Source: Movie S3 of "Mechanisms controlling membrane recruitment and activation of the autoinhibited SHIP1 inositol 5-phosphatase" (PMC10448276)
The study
The authors use single-molecule TIRF microscopy on artificial supported lipid bilayers, and in neutrophil-like cells, to ask how SHIP1 and its domains interact with membrane lipids and what controls its recruitment and activity. A panel of established lipid-binding domains serves as reference.

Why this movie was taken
It shows one reference protein, the purified PH domain of human Grp1, a PI(3,4,5)P3 sensor, labelled with Alexa Fluor 647 (about 1 pM in solution according to the figure legend). There are no cells. The bilayer is 98% DOPC and 2% PI(3,4,5)P3. TIRF illuminates only a thin layer at the glass, so labelled protein at the membrane appears as bright spots on a dark, noisy background. Single panel, greyscale. Frames were taken every 50 ms and play at 20 frames per second; the printed clock runs from 0.00 to 19.90 s. Scale bar 2 µm. Identification rests on the file's caption; the companion movies of TAPP1 and LactC2 use the same interval and scale bar.

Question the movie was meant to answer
How do individual Grp1 molecules behave at a membrane containing PI(3,4,5)P3, and how long does each spot stay?

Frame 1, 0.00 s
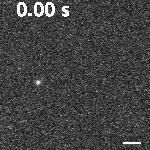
The system is a minimal version of PI(3,4,5)P3 signalling: a fluid DOPC bilayer carrying 2% PI(3,4,5)P3, with a trace of Grp1 PH domain in the solution above. In cells, PI3K makes this lipid and phosphatases such as SHIP1 remove it, so PH domains arrive and leave as its level changes. Here no enzyme is present and the lipid supply should stay constant, so the movie isolates binding itself. From other work, the Grp1 PH domain grips the lipid's phosphorylated inositol headgroup in a basic pocket and penetrates the bilayer only shallowly, so the bound domain drifts in the membrane plane almost as fast as a lipid until it lets go (PMC3316598). Track lengths should therefore report dwell time, although dye bleaching also ends a track.

At the start, the membrane is almost empty of protein: one Grp1 spot stands clearly above noise in a field about 17 µm wide, and a few fainter patches are too weak to call. Two percent lipid should offer tens of thousands of binding sites per square micrometre, so the picomolar protein, not the lipid, probably limits occupancy. The compact, diffraction-sized spot fits a single domain that moved little during this exposure, but one frame cannot show when it bound, whether it diffuses, or whether it is stuck or clustered.

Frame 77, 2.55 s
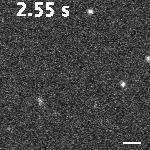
Grp1 PH domains are now landing from solution and roaming the bilayer, as expected for a protein held by a mobile lipid. By 0.05 s a second domain appears more than 6 µm from every edge and from the first domain, where there was none one frame earlier, so it must have bound there directly. It can be followed frame by frame to 1.10 s, a dwell of about 1.1 s that ends well inside the field, by unbinding or dye failure. Up to five clear spots are present at once around 1 s, and four at 2.55 s. The clear spots shift by roughly 0.5 µm per frame in varied directions, suggesting diffusion of about 1 to 2 µm²/s, near that of a lipid in a supported bilayer. Some spots look ragged or elongated, probably because the domain moves during the exposure.

One faint patch near a margin stays put from the start, and another holds its place in the interior, blinking, between 0.60 and 1.90 s. Both give only about a third of the light of a mobile domain, so they are probably impurities or poorly excited dye at membrane defects. Their tracks would not report normal lipid binding.

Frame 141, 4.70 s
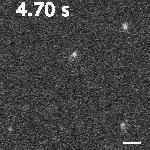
Grp1 PH domains are turning over on the bilayer: mobile spots fall from four to one by 3.60 s, then recover to three. With so few molecules, that swing fits chance arrivals and losses and needs no change in PI(3,4,5)P3. A domain near mid-field at 4.00 s, over 7 µm from the nearest edge, was absent 50 ms earlier, so it bound there from solution. It wanders within about 0.7 µm, fades in place at 4.45 s and is gone by the next frame: a stay of about 0.5 s. Similarly, a bright domain more than 4 µm inside the field at 3.25 s is gone by 3.60 s, which suggests unbinding, bleaching or a dark dye state more than escape.

As the mid-field domain fades, another appears about 4.6 µm away, much too far to be the same molecule, and this newcomer is the one still bound near mid-field at 4.70 s. Towards the lower margin, too, what could pass for one long track between 2.40 and 3.65 s is at least two molecules, because a second domain shows before the first has gone; the first lasted about 0.75 s. Dwells here are therefore mostly below a second, and links across skipped frames would overstate them. The faint stationary patch persists, supporting its exclusion from the mobile population.

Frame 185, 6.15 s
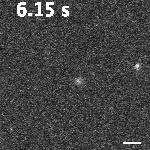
Grp1 PH domains continue to land, diffuse and disappear, and the swing in clear spots from four at 4.90 s to one by 5.65 s and two now again looks like chance turnover. The domain captured at 4.45 s dims at 5.00 s and is gone by 5.05 s, a dwell of about 0.6 s. It was over 5 µm inside the field, so unbinding or dye loss fits better than escape.

Another domain appears, dim, at 5.55 s about 5.5 µm from any edge and sharpens by 5.60 s. It probably bound from solution partway through an exposure and then wandered about 1.1 and 1.7 µm over successive 0.25 s steps, roughly 2 µm²/s. At 6.00 s it shows as two faint lobes about 1.6 µm apart, which fits one unusually large step within an exposure, though a brief hop off and back onto the membrane, as reported for PH domains in other work (PMC4671060), would look similar. Its broader spot now fits ordinary motion blur.

At 5.20 s two spots lay about 1 µm apart, followed by one elongated spot. That could be a chance meeting or one fast-moving molecule, so it does not show dimerization. The stationary patch faded towards noise, then returned in place, compatible with a stuck, blinking fluorophore.

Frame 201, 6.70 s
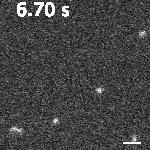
Grp1 PH domains bind faster than they are lost over this half second, so clear spots rise from two to five, still within chance for so few molecules. The clearest landing comes last: a domain about 3 µm from the nearest edge at 6.70 s was absent 0.1 s earlier, which fits capture from solution, though a dye leaving a dark state is possible. The additions near the lower margins could have diffused in instead.

The mid-field domain first seen at 5.65 s is probably still bound, giving a minimum dwell of about 1.05 s. Its steps of roughly 0.3 to 1.4 µm per 0.1 s suggest about 1 to 2 µm²/s, the lower end of the earlier estimate and still compatible with drifting on its lipid. The compact spot spreads during a large step, supporting motion blur.

The domain near the lateral edge appears to jump about 3 µm between 6.50 and 6.60 s, too far for that mobility. One molecule probably left as another entered, so its track should not be counted as one dwell.

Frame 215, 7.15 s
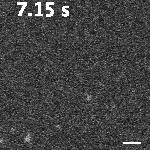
Losses of Grp1 PH domains now outpace arrivals, with clear spots falling from five at 6.70 s to one or two by 7.10 s. The domain first seen at 5.55 s is still there at 6.80 s and has gone by 6.85 s, about 5 µm inside the field. If it was one molecule, it stayed about 1.3 s, and unbinding or dye loss ended the track. The domain that landed at 6.70 s fades at 6.95 s, more than 3 µm from an edge, so it lasted only about 0.3 s. Such spread is expected if release is random. The two domains near the lateral edge could simply have diffused out.

The elongated spot at 6.70 s is best explained as a mobile domain beside the stationary patch. The two separate by 7.00 s: the patch stays put while the domain moves about 1 µm in 0.1 s. Since 6.40 s that domain had lingered within about a micrometre of the patch, perhaps by chance or through brief trapping at the same defect. At 7.15 s a faint new domain appears nearly 6 µm from any edge, probably captured from solution partway through the exposure.

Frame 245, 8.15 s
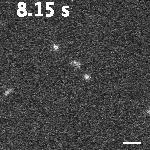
Grp1 PH domains are again landing faster than they leave, raising the clear interior spots from one or two to four, plus a partial spot at the lateral edge. The faint arrival at 7.15 s is sharp by 7.30 s, supporting capture from solution, and can plausibly be followed to 8.15 s, a minimum dwell of 1.0 s. A second domain, absent at 7.30 s, appears by 7.50 s about 7 µm from any edge and probably remains bound at 8.15 s, at least 0.65 s later. A third lands between 8.00 and 8.15 s, about 5 µm inside.

The two longer tracks take steps of about 0.6 to 1.5 µm per 0.15 to 0.2 s, giving roughly 1.5 to 2 µm²/s for each. That agreement favours a shared mode of binding to mobile lipid. The second domain alternates between compact and smeared, as motion blur predicts. The near alignment of three domains is probably chance; they remain well separated, giving no sign of clustering.

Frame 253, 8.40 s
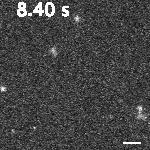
Losses and arrivals of Grp1 PH domains nearly balance here, but in different places. The two interior domains nearest mid-field, probably the longer tracks, disappear 50 ms apart. One dims almost in place at 8.20 s and is gone at 8.25 s, as expected if it unbinds or its dye fails partway through an exposure. The other wanders about 1.1 and 0.7 µm, then is gone by 8.30 s. If the links hold, those dwells were about 1.1 and 0.85 s respectively. The domain that landed just before 8.15 s remains, the survivor of a pair still 1.8 µm apart at 8.25 s, so merging is unlikely.

The domain cut by the lateral edge diffuses inward by 8.40 s, now with a dimmer one about 1 µm away, close enough to the edge to have entered too. Another near the top may have landed or emerged from behind the printed clock.

Several faint specks hold place, suggesting more than one stuck site.

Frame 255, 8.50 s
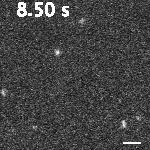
Grp1 PH domains continue to exchange, with one probable landing and one probable loss almost cancelling. A broad spot appears at 8.45 s nearly 3 µm from the nearest margin, then sharpens by 8.50 s after shifting only about 0.4 µm. The close pair lay about 2.5 to 3 µm away at 8.40 s, far more than the roughly 0.6 µm expected in 50 ms, so capture from solution fits better than movement from that pair. Only one spot remains where the pair was, and it is dimming. Either the brighter member left, or it moved about 1 µm as the dimmer one vanished.

The domain that landed just before 8.15 s probably stays bound, for at least 0.35 s so far, moving about 0.5 and 0.2 µm. The domain near the clock smears along about 1 µm in one exposure, direct support for rapid drift. Another skims the lateral edge and returns, showing how a field boundary can split one dwell. Faint stationary specks still look stuck.

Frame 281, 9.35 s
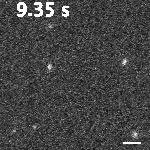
Two Grp1 PH domains probably stay bound throughout this interval while others come and go, so dwells of about a second recur. The domain that landed just before 8.15 s can be followed to 9.35 s, about 1.2 s so far. Up to 9.20 s it ends near where it began, as an undirected walk can; at 9.25 s it is drawn out into a faint streak that spans the 2 µm to its next position, so the larger shift is fast diffusion of one molecule rather than a swap. The domain first seen at 8.45 s has lasted at least 0.9 s, and its steps give nearly 2 µm²/s, again matching drift on a lipid. It smears into a streak at 8.80 s and is compact at 8.90 s, as motion blur predicts.

A domain absent at 9.15 s is bright by 9.20 s about 3 µm from the nearest edge, probably captured from solution, then moves 1.4 µm. Briefer sightings near the margins could be entry and exit. Two specks fade and return in place, supporting stuck, blinking fluorophores.

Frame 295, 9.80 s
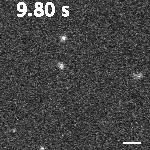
Three Grp1 PH domains stay bound and mobile throughout these 0.45 s, so this stretch is mostly retention rather than turnover. The uppermost is faint at 9.35 s and bright by 9.40 s, which fits a landing partway through an exposure, though it lay near enough to the clock to have emerged from behind it. Its minimum dwell is 0.45 s and still running; the other two were already bound. Step sizes give about 0.7 to 1.5 µm²/s, somewhat below several earlier estimates, but such short tracks scatter widely.

All three smear at 9.60 s and shift about 1.3 to 1.5 µm in the same lateral direction overall. A stuck speck holds its place, arguing against stage drift. Three random walks could agree by chance, and local membrane flow is not established.

A fourth domain disappears after 9.50 s within 1 µm of the lateral edge, so it may simply have left. Another appears at the lower margin by 9.60 s, an entry or a landing.

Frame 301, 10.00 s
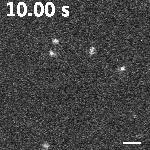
Retention continues, with one fresh capture: the four mobile Grp1 PH domains already bound all stay, and a fifth appears at 9.90 s. It lies more than 6 µm from any edge and over 3 µm from the nearest bound domain, so it probably landed from solution. It is faint and smeared at first and sharp 50 ms later, which suits arrival partway through an exposure.

The longest-held domain, captured just before 8.15 s, has now probably stayed about 1.9 s; the two that appeared at 9.20 and 9.35 s have stayed about 0.8 and 0.65 s, and the one near the lower margin about 0.4 s if it is the spot seen at 9.60 s. Frame-to-frame steps of roughly 0.1 to 0.9 µm give about 1 to 2.5 µm²/s, consistent with riding a lipid.

Two domains approach from about 3 to 1.4 µm but remain separate, giving no sign of pairing. The three older domains again shift the same lateral way, but the lower one drifts slightly opposite and the newcomer barely moves sideways, which weakens the idea of local flow. A stuck speck fades by 10.00 s, probably blinking or bleaching.

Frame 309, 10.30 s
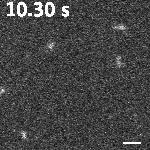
Two interior Grp1 PH domains are lost and at least one other arrives, so the earlier retention gives way to turnover. The close pair narrows to about 1.2 µm at 10.05 s, then one member is left as a faint remnant at 10.10 s and is gone. The survivor is not clearly brighter, so unbinding or dye failure partway through the exposure explains the loss better than pairing. The lost member was the domain captured just before 8.15 s, so it had probably stayed about 2 s, the longest dwell so far. A second domain, captured only at 9.90 s, nears another to about 1.7 µm, then is gone by 10.20 s while its neighbour stays: about 0.3 s.

A spot appearing that instant, nearly 3 µm from any edge, lies about 3 to 3.5 µm from the lost one. That is far beyond the roughly 0.6 µm expected in 50 ms, so it is probably a fresh capture. By 10.30 s it smears, as rapid drift predicts.

The two persisting upper domains move about 0.2 to 0.8 µm per frame, near 1 µm²/s, and each has probably stayed about a second. The lower-margin track jumps about 1.7 µm at 10.25 s, so an exchange of molecules is possible. A spot at the opposite lateral edge may have entered.

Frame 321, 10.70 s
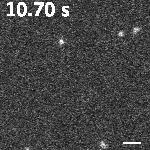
The three interior Grp1 PH domains all appear to hold on for this 0.4 s, so turnover gives way to retention again. With continuous links, the one that set out below its neighbour near the lateral edge, in view since 9.20 s, reaches a dwell of about 1.5 s, although one link just before 10.70 s needs about 1.5 µm in a single frame. The upper domain nearer the clock, in view since 9.35 s, has stayed about 1.35 s, and the one captured at 10.20 s at least 0.5 s. None yet passes the roughly 2 s of the domain lost at 10.10 s. Frame-to-frame steps give about 1 to 2 µm²/s, still close to lipid mobility.

Their net paths now diverge: one moves about 3 µm toward the top while another heads for the lateral edge, which further weakens the idea of local flow. Those two end about 1.7 µm apart, still separate.

Exchange is confined to the margins. A lateral-edge spot vanishes by 10.40 s, and another domain probably enters below at 10.35 s. The newcomer then shifts only about 0.4 µm or less between sightings, perhaps by chance or through brief trapping. The lower domain straddles the boundary, so its dwell may be cut short.

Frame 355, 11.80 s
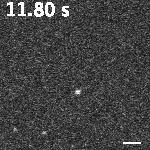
Losses of Grp1 PH domains outpace captures over this 1.1 s, leaving one clear mobile domain of the five present, again within chance for so few molecules. The exception is a fresh landing: a domain about 4.5 µm from the nearest edge is faint at 10.75 s and bright by 10.80 s, as for capture from solution partway through an exposure, and it can be followed to 11.80 s, about 1.05 s so far. Its steps of about 0.7 to 1.8 µm give roughly 1.5 µm²/s, as for earlier tracks. It is two-lobed at 11.05 s and again at 11.20 s, which fits rapid movement within one exposure.

Of the upper pair, the inner member disappears after 10.80 s about 3 µm inside, probably by unbinding or dye failure, after about 1.6 s if its links hold. The outer, captured at 10.20 s, is last seen as a faint streak at 11.20 s nearly 2 µm from the upper margin, a dwell of about 1.05 s. The domain nearer the clock, in view since 9.35 s, compacts and vanishes after 11.25 s, about 1.9 s in all, though it lies close enough to the clock to be hidden. Both lower domains could have diffused out.

A faint speck near the lateral edge holds place from 11.40 s, probably stuck. Another faint spot at 11.80 s cannot yet be classified.

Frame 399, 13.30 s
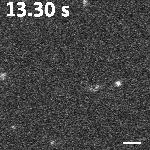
One Grp1 PH domain probably stays bound throughout this 1.5 s while others come and go. If the links hold, the domain first seen at 10.75 s is the one mid-field at 13.30 s, a dwell of about 2.5 s so far, longer than the earlier stays of about 2 s. Its steps give about 1.5 µm²/s, so a long stay does not mean immobilization. It alternates between compact and smeared, as a molecule drifting with its lipid should, though two single-frame steps of 1.3 to 1.5 µm leave room for an unseen swap or a brief hop.

Another domain, absent at 12.95 s, appears faintly at 13.00 s and brightens by 13.05 s, over 3 µm from the nearest edge and from any bound neighbour, so solution capture is likely. The pair at 13.30 s stays about 2.5 µm apart. Domains near both lateral edges and at the upper margin could have entered; one near a lateral edge probably diffuses out about 13.20 s.

The spot left unclassified at 11.80 s stays in place, then fades after 12.35 s, so it was probably stuck. The neighbouring speck stays within about 0.3 µm as its brightness fluctuates.

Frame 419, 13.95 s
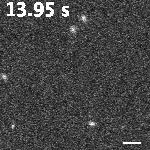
Losses and captures of Grp1 PH domains nearly balance, but the molecules on the membrane change. The long-lived mid-field domain probably stays until 13.60 s, stretching its dwell to about 2.9 s if the links hold, and is gone by 13.65 s, over 5 µm inside the field. Its neighbour vanished by 13.60 s about 3 µm from an edge. Unbinding or dye failure fits both losses better than escape.

A domain absent at 13.70 s appears lower down at 13.75 s, about 4 µm inside. It lies nearly 3 µm from the last position of the lost mid-field domain and follows two empty frames, so a fresh capture is likelier than its return.

The domain from the upper margin, in view since about 12.95 s, has stayed about 1.0 s, with steps suggesting about 1 µm²/s. Another probably lands beside it at 13.55 s, moves about 3 µm away from it by 13.80 s and is gone at 13.85 s, a dwell of about 0.3 s ended by a loss rather than by overlap. The second upper spot at 13.95 s, first seen faintly at 13.90 s, is probably a new arrival, though it could have emerged from behind the clock. Nothing establishes pairing. The stuck speck holds its place.

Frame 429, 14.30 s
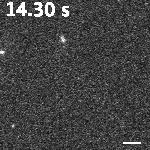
Losses of Grp1 PH domains now dominate, leaving one clear interior domain. The lower domain, first seen at 13.75 s, is still bound at 14.10 s and gone by 14.15 s, over 3 µm from any edge. It therefore stayed about 0.4 s before unbinding or losing its dye. The outermost upper domain, the one that came from the upper margin, dims at 14.00 s and is absent 50 ms later, as expected if release or bleaching falls partway through an exposure; it had been in view for about 1.05 s. The margin and clock are near enough that escape remains possible.

The other upper domain, the newcomer of 13.90 s, stays bound, about 0.4 s so far. It barely shifts between 14.10 and 14.20 s, then moves about 1.6 µm by 14.30 s, passing through a two-lobed streak at 14.25 s. Random diffusion of roughly 1.5 to 2 µm²/s allows both, so the pause need not mean trapping.

The lateral-edge domain reaches the boundary by 14.20 s. The bright spot at that edge at 14.30 s, nearly 2 µm away, could be its return or another domain entering. The stuck speck dims and recovers in place, probably blinking.

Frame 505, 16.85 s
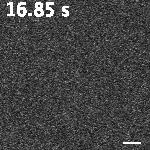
The bilayer has almost emptied of mobile Grp1 PH domains: losses go largely unreplaced, and only a few brief sightings punctuate the interval. The upper domain dims at 14.50 s and is gone by 14.55 s, about 4 µm inside, so unbinding or dye loss ended a stay of about 0.6 s. Another domain is captured 5 µm away at that moment and lasts only 0.15 s. One skims the lateral edge until 15.00 s, then no clear mobile domain is seen for almost a second.

A domain appears at 15.85 s nearly 2 µm from an edge and fades by 16.05 s. At 16.45 s a faint spot rises about 1 µm from where that one faded, shines at full brightness, drifts about 1.3 µm and fades at 16.80 s, a complete 0.35 s stay. It may be a new capture, or the same domain after a dark dye state or a brief hop off the membrane.

A lull this long is harder to credit to chance than earlier swings. Fewer fluorescent domains may be arriving, perhaps as picomolar protein is depleted or bleached; PI(3,4,5)P3 loss has no obvious cause here. The few domains that do land are as bright as before, which argues against focus or laser loss. The stuck speck stays visible until 16.00 s, then disappears, probably by bleaching.

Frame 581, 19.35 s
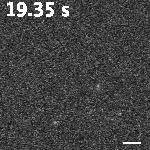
Little Grp1 PH domain reaches the membrane in this interval, and most of what appears is faint and held in place rather than riding a lipid. The clear exception comes early: a domain appears at 17.05 s nearly 5 µm from any edge, reaches the full brightness of earlier mobile domains at 17.10 s and is gone by 17.20 s, a stay of about 0.15 s. A fainter spot a few micrometres away seems to move over the same frames.

Two faint interior spots absent at 17.65 s are present by 18.10 s. One stays within about 0.2 µm and is hard to see after 18.70 s. The other creeps only about 0.7 µm in over a second, where a freely drifting domain at 1.5 µm²/s would shift about 1.5 µm every 0.4 s. A third, lower site glows faintly from 17.00 s, then fades and returns in place through 19.35 s. These specks give only about a third of the light of a mobile domain, although a molecule that does not move should look sharper, not dimmer. They are therefore probably impurities or poorly excited dye caught at bilayer defects rather than ordinary bound Grp1, and their persistence should not be pooled with lipid-bound dwells.

The shortage of mobile arrivals has now lasted about five seconds, too long to be likely by chance at the earlier landing rate, so depletion or bleaching of the protein pool remains possible.

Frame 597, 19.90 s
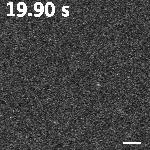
Grp1 PH domain can still bind and roam this membrane at the end of the movie, but sightings stay rare. One bright domain, absent at 19.35 s, is about 1 µm from the lateral edge at 19.40 s. It shifts nearly 1 µm in 0.1 s, as mobile as the earlier lipid-bound tracks, and is gone by 19.65 s. It could have landed or drifted in, and probably drifted out, so its stay says little about unbinding. Its brightness argues against focus loss, leaving depletion or bleaching of the protein pool as likelier reasons for the lull; chance alone is unlikely to explain so few landings since about 14 s.

The two interior sites persist, dimming and returning within about 0.2 µm. Both are fainter than the mobile domain and probably stuck, so they should be excluded from dwell measurements.

Overall, mobile domains that both landed and vanished inside the field typically stayed about half a second, averaging about 0.7 s; some lasted about a second or two and one probably 2.9 s. Bleaching, blinking and skipped or swapped links make these provisional estimates of true binding time.

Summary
Grp1's PH domain recognises the PI(3,4,5)P3 headgroup, as known from other work (PMC3316598), and reads this lipid out by binding reversibly. In this cell-free bilayer the domains arrive from very dilute solution, wander in the membrane plane and disappear. At 0.00 s one clear spot is present. From 0.05 s new domains appear several micrometres inside the field within a single frame, best explained by capture from solution. Until about 14 s roughly one to five mobile domains are present at a time, and their number swings as expected for chance arrivals and losses. Their mean square displacement grows linearly with time and gives about 1.5 µm²/s, close to lipid mobility, so a domain probably rides the lipid it holds. Many interior tracks end far from any edge, by unbinding or dye failure. After about 14 s landings become rare: single brief domains are seen at 14.55, 15.85, 16.45 and 17.05 s and one near an edge at 19.40 s. By 18.10 s most visible spots are faint and nearly stationary, probably stuck at defects. No stable pairing or clustering was established.

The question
The movie answers the behaviour clearly and the dwell time only partly. Individual Grp1 domains bind briefly, diffuse fast and vanish singly. Landing is best seen at 4.00 and 9.90 s, and at 7.15 s where a faint interior domain then sharpens; motion blur shows in the smeared or two-lobed spots at 9.25 and 13.30 s. Among some thirty domains that both landed and vanished inside the field, the typical stay was about 0.5 s and the average about 0.7 s. Examples run from about 0.3 s (6.70–6.95 s) to about a second (7.15–8.20 s) and about two (8.15–10.10 and 9.35–11.25 s). The longest, from 10.75 to 13.60 s, reached about 2.9 s if its links hold. These are apparent dwells. Bleaching, blinking, edges and swapped molecules prevent a true off-rate. In the companion movie of TAPP1, with the same dye and frame interval, tracks last clearly longer, so bleaching is probably not what ends most Grp1 tracks, unless the laser power differed.

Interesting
First, mobile domains become scarce after about 14 s. Interior landings fall from about 2.5 per second to three or four in the last six seconds, which chance is unlikely to produce. The few late domains are as bright as before, so focus or laser loss is unlikely; the pool of fluorescent protein near the membrane may be depleted by adsorption or bleaching. I am fairly sure the drop is real, but not of its cause. The TAPP1 movie shows no such drop in occupancy. Longer movies at several laser powers, with fresh protein added or a new field viewed, would separate these.

Second, mobility stays near that of a lipid, even in the longest track. Earlier single-molecule work found the PI(3,4,5)P3-bound PH domain as mobile as one lipid (PMC3316598), whereas simulations favour three to five PI(3,4,5)P3 around each domain (PMC7030919). I am fairly sure of the mobility, but this movie does not settle the stoichiometry. Tracking a labelled lipid alongside, and varying PI(3,4,5)P3 density, would test it.

Third, some faint sites hold place, fading and returning, notably near the lower lateral margin (9.80, 13.30 s) and in the interior late on. They give only about a third of the light of a mobile domain, so they may be impurities or poorly excited dye at bilayer defects rather than ordinary Grp1. I am fairly sure they are immobile, less sure what they are. Protein-free, PI(3,4,5)P3-free and binding-dead mutant controls would help.

